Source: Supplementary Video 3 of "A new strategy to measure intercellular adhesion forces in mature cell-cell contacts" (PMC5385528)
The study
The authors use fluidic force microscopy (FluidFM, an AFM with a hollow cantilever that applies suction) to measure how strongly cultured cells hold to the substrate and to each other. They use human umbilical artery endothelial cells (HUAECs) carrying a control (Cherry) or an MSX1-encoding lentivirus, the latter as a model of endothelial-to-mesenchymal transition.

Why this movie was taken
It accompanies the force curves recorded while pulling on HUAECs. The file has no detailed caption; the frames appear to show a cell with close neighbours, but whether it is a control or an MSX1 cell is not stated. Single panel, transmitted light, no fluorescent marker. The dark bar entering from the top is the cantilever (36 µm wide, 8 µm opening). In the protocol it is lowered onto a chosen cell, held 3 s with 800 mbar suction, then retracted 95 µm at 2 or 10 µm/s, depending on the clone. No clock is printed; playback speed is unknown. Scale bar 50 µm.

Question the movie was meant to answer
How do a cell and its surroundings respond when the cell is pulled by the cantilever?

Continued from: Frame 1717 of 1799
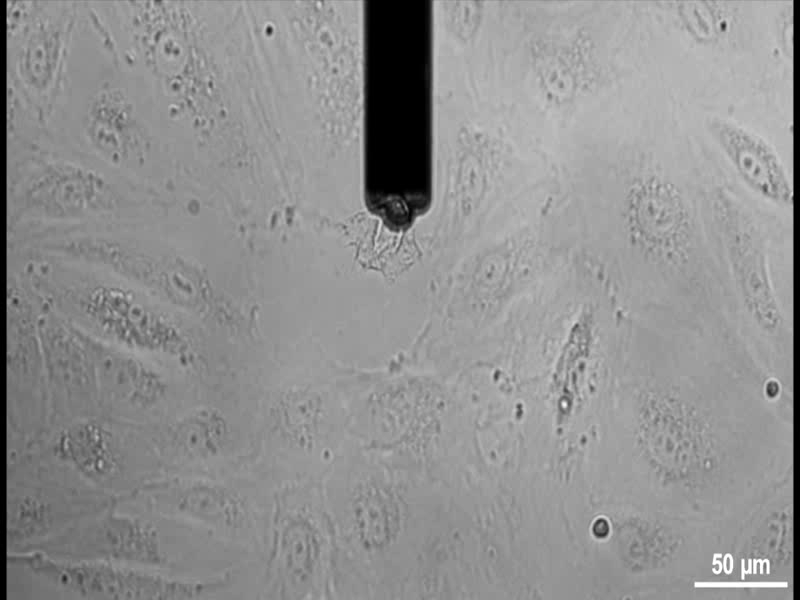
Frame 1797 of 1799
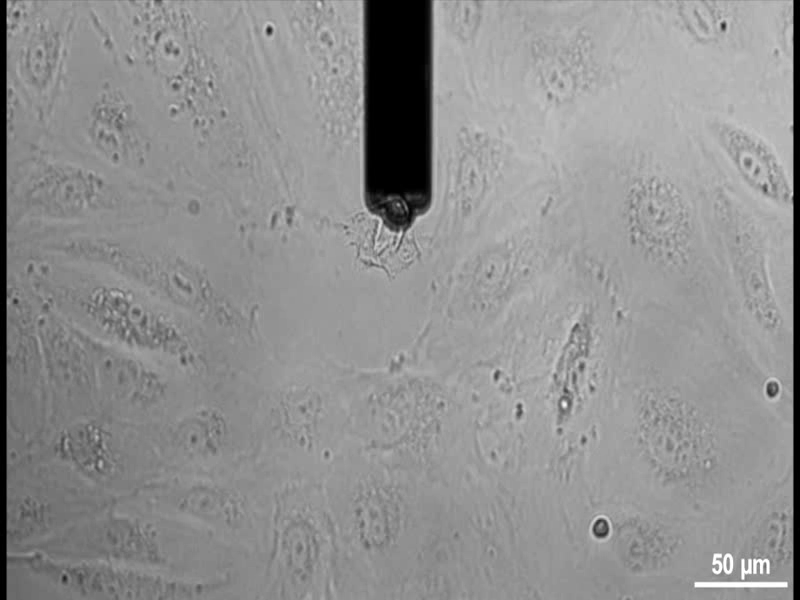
The detached cell and the sheet have both come to mechanical rest. With the probe stopped, the cell stays on the tip and its scalloped veil keeps nearly its full length, shortening by no more than about 1–2 µm. Elastic stretch held only by fluid drag should have sprung back, so the lengthening I attributed to drag was more likely lasting unfolding or slow, viscous deformation of the lifted margin. Little further rounding is visible, so any actomyosin contraction is now slow or resisted by the folded cortex.

A faint beaded line lies between the veil and the stationary fragments. It is probably residue along the former cell border, but a slack tether cannot be excluded.

Neighbouring nuclei, granules and the ridged border stay put, with no visible recoil or spreading into the gap. The surroundings therefore lost one cell while largely keeping their own anchorage. The images alone cannot say how much of the resistance came from matrix adhesions and how much from junctions.

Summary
Endothelial cells generally hold their place through integrin adhesions to matrix and cadherin junctions with neighbours, both tied to contractile actomyosin. Playback speed is unknown, so times are frame numbers.

The flat sheet rested undisturbed while the probe moved over one cell's nuclear region (1–397); that cell had neighbours on several sides and probably a small gap on one flank. Focus then jumped to the tip, and probe and sheet converged steadily (about 450–885) and held still (885–1085), probably contact and suction, with no visible response. Retraction began near 1085. A curved front spread through the target's cytoplasm to about 27 µm from the aperture (about 1170–1260), probably the cell peeling from the matrix. From about 1390 a strand stretched toward the border with the next cell. It let go abruptly near 1450, and a last process near 1500. The cell mass drew in slightly, and the probe came back down (about 1642–1675), revealing a smooth vacated area. By 1717 the probe had carried the cell away, its margin trailing as a scalloped veil. Neighbours kept their nuclei and positions, apart from a ridged border beside the space, and did not visibly spread into it.

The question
The movie answers largely in outline. The pulled cell probably peels from its centre outward, stretches into strands at its edges, releases them in at least two abrupt steps and stays on the probe (1085–1505; clearly free by 1689). If the steady retraction (about 1085–1575) spans the protocol's 95 µm, the releases come after roughly 70 and 80 µm of lift. Its surroundings respond little: a ridge and fragments appear on one adjoining border, while neighbouring cells end within about 0.2 µm of their former arrangement (compare 1–300 with 1741–1798). The target's own attachments therefore failed before its neighbours' anchorage did.

The order suggests that adhesions under the cell's centre yielded first and peripheral attachments last, but the images do not identify which of the last ones were junctions. Without the force curve, clone identity or a matched control, the movie cannot give adhesion strength or show an MSX1 effect.

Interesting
The moving front (1170–1260) looks like a peel line. I am confident that it moves and is not a focus effect, and moderately confident that it marks loss of matrix contact. Interference reflection or TIRF imaging of paxillin during the pull would show directly where adhesions break.

The lifted margin keeps its veil-like, ribbed shape after the probe stops (1717–1797). Lasting cortical deformation or actin-rich folds could explain this. I am confident of the shape, less so of the cause. LifeAct imaging with and without blebbistatin, during a longer hold, would test whether actomyosin maintains it.

The neighbour's near border stays ridged, with fragments where the strand had pointed (1669–1797). It may carry torn junctions, or membrane left by the target. Confidence is moderate for local alteration and low for its origin. Labelling the target's membrane and VE-cadherin in different colours would distinguish these, and a membrane-impermeant dye would reveal wounding.

Neighbours neither retract nor spread into the space after losing a cell. Strong matrix anchorage could prevent recoil, or little tension may have crossed the lost contacts; closure may simply need longer. Confidence is high for the short-term stillness, low for its cause. Traction force microscopy and hours of follow-up, comparing control with MSX1 cells, would separate these.

